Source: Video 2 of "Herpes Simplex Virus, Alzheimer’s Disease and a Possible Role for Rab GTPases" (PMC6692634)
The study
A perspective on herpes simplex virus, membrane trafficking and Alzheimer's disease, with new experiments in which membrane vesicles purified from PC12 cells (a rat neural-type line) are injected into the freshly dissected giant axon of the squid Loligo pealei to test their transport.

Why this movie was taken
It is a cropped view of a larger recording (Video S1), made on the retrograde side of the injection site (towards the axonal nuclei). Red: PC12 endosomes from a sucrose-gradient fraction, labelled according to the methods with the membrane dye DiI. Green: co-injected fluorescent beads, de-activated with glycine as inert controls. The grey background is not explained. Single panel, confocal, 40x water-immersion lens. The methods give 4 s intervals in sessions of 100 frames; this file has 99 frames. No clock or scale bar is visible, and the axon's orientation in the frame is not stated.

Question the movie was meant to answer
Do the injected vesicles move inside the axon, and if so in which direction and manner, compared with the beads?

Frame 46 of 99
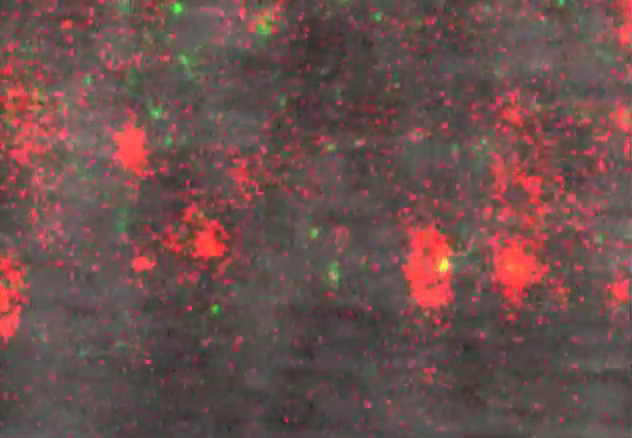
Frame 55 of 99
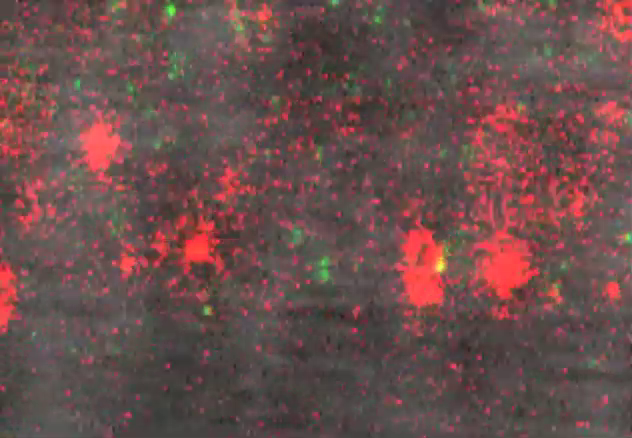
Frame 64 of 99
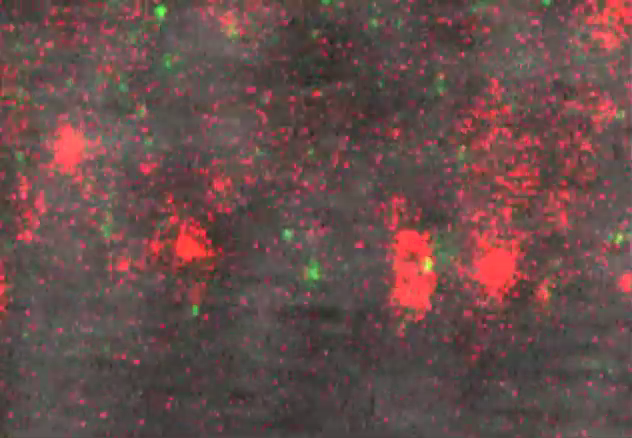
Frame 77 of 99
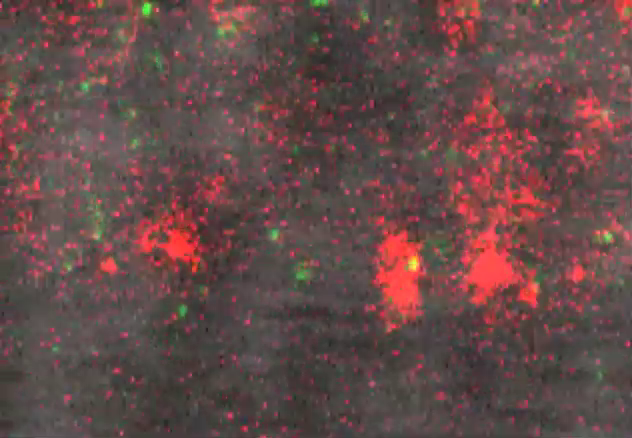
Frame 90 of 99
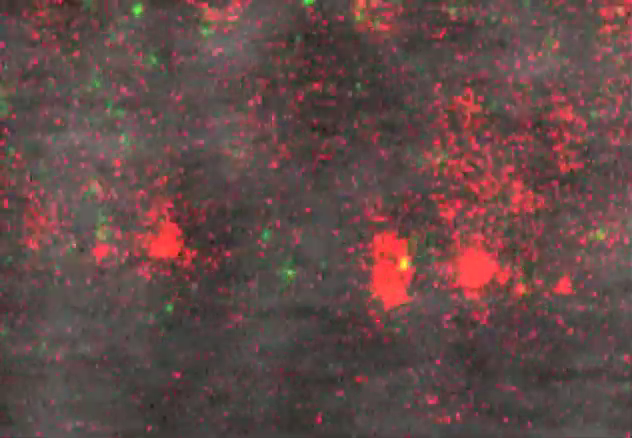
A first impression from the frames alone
Several separate cargoes switch to retrograde movement within about 45 s while beads keep drifting. Seen: by frame 62 the long-running patch is stalled, the margin cluster is waiting, the puncta cluster is at its anterograde limit, and the small compact patch is still creeping anterograde. Between about frames 62 and 73 the stalled patch resumes, the margin cluster sets off, the puncta cluster turns back and the small patch jumps back. A bead a few µm from the small patch shows no matching jump. The notes treat these as independent events with separate motor teams. Inference: the clustering in time could mean a shared trigger, such as a calcium, phosphorylation or ATP change that favours dynein or weakens kinesin, or a mechanical relaxation of the cytoskeleton that carries membranes. With only four cargoes, chance is a serious alternative.

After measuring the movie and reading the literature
Coinciding vesicle restarts look like chance, not trigger
Four of four injected vesicle clusters named in a squid axon did start or resume moving toward the cell body within about 35 seconds, but in the wider recording such starts were not detectably bunched in time and one other cluster set off the opposite way at the same moment, so chance is the likeliest reason.

Four of four named membrane clusters in this injected squid axon did switch toward the cell body in the stated window. After subtracting drift, the long-running patch resumes at about frame 63-64, the puncta cluster turns at 62-63, and the small patch jumps back at 70-73; the margin cluster departs at about 64 (seen). The puncta track is the least certain. Bead drift is fastest in frames 67-72, but by only about 2 pixels against a 38-pixel jump. The long patch was not steadily stalled: it had already stepped retrograde at frames 54-57.

What speaks for a shared cause comes first. Three starts lie within about 8 s. At one detection threshold, 4 of 10 retrograde starts in the wider field fall in this window against 1.4 expected, and 9 of 25 starts of both directions fall in the window from frame 54 (p 0.15). My scan is also insensitive: it isolates only 2 of the 4 named switches at threshold 14 and 1 of 4 at threshold 10. Per-cargo time shuffling was not done, and no calcium or ATP signal was recorded.

Even so, the trigger idea is not supported. The crop is the left end of Video S1. There, 0 of 27 clustering scans reach p below 0.05; retrograde starts give p 0.35 to 0.99. One compact patch just above the crop moves anterograde at frames 66-73, in the same window, which a dynein-favouring signal should not cause. That is one verified counter-example; the other anterograde candidates are the small patch itself or unverified. Cargoes also switch at other times, and the four events differ in kind. In a different injection, Video S3, 0 of 12 scans reach p below 0.05.

A video refresh at file frame 65 may have sharpened the margin onset, although two cargoes move before it.

The likeliest account, at about 80%, is that each cargo stops, starts and reverses on its own and that the coincidence is chance. The paper already reports discontinuous retrograde and anterograde movement; Fig. 1A follows only the long-running patch, and its supplement mentions no synchrony. Purified opposing motors reproduce runs, pauses and reversals without regulators. Collective movement is known in crowded COS-7 cells, for jammed or adjacent cargo. The switches are seen; their cause, and that motors drive them here, are inferred. A local release in this one axon stays possible at about 8%.

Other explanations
Local, direction-neutral release of stalled cargo (gel loosening, crowding relief) around f54-66: ~8%. For: retrograde starts plus one verified anterograde start; p 0.15 at one threshold. Against: not robust across thresholds; beads show no release.
Shared biochemical trigger (calcium, phosphorylation, ATP) favouring dynein: ~5%. For: three near-coincident starts, and the scan is insensitive. Against: one clear opposite start, no wide-field excess; no reporter, so untested directly.
Mechanical pulse or axon shift: ~3%. For: bead drift fastest in f67-72. Against: ~2 px excess; grey background above, below and within the stream drifts smoothly (sampled every 4 frames).
Compression artefact making starts look simultaneous: ~4%. For: refresh at file frame 65. Against: two cargoes move before it, small patch six frames after, µm displacements persist. It may sharpen the margin onset.

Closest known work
Nearest: PMC10662051 (opened, passages): vesicles with purified dynein-dynactin-BICD2 and KIF16B run, pause and reverse by stochastic motor attachment without regulators. Same behaviours; in vitro, single vesicles, timing between vesicles not addressed in the passages read.
PMC6692634 (opened, source): same cargo and axon, stop-and-go and bidirectional; no switch-timing analysis.
PMC10645962 (opened, passages): COS-7 cells, jams, tandem and collective same-direction movement; concerns jammed or adjacent cargo, not timed switching across tens of µm.
PMC5132087 (opened, passages): distinct cargo classes move independently in SCG axons.
Not opened, abstract only: PMC3680447 (kinase pathway inhibits transport in squid axoplasm), PMC12937800 (pauses as active motor-driven states).
Left as new: only the timing coincidence of 4 cargoes in one recording, which is not statistically established.

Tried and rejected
Bead/background pulse: excess too small. Blob linking in S1: lost fast cargo; replaced by an oriented kymograph filter that recovers the long run, margin run and right-hand cargo. Automatic margin tracks in a check (S2) and a check (S1) locked onto static signal and were discarded, so S1 confirms margin departure through the kymograph and filter, not that track. Of 5 anterograde starts listed at f58-64 (threshold 14), only 2 are independently seen: the upper patch, and the small patch's own creep; a track near the f64 candidate (x~482) showed only drift, two were not checked. pOval, bT2 and early bR tracks hop between objects and were not used for drift. The null assumes uniform onset times and fragments of one run can count twice. Apparent S3 burst near f43-58: p 0.15-0.72.

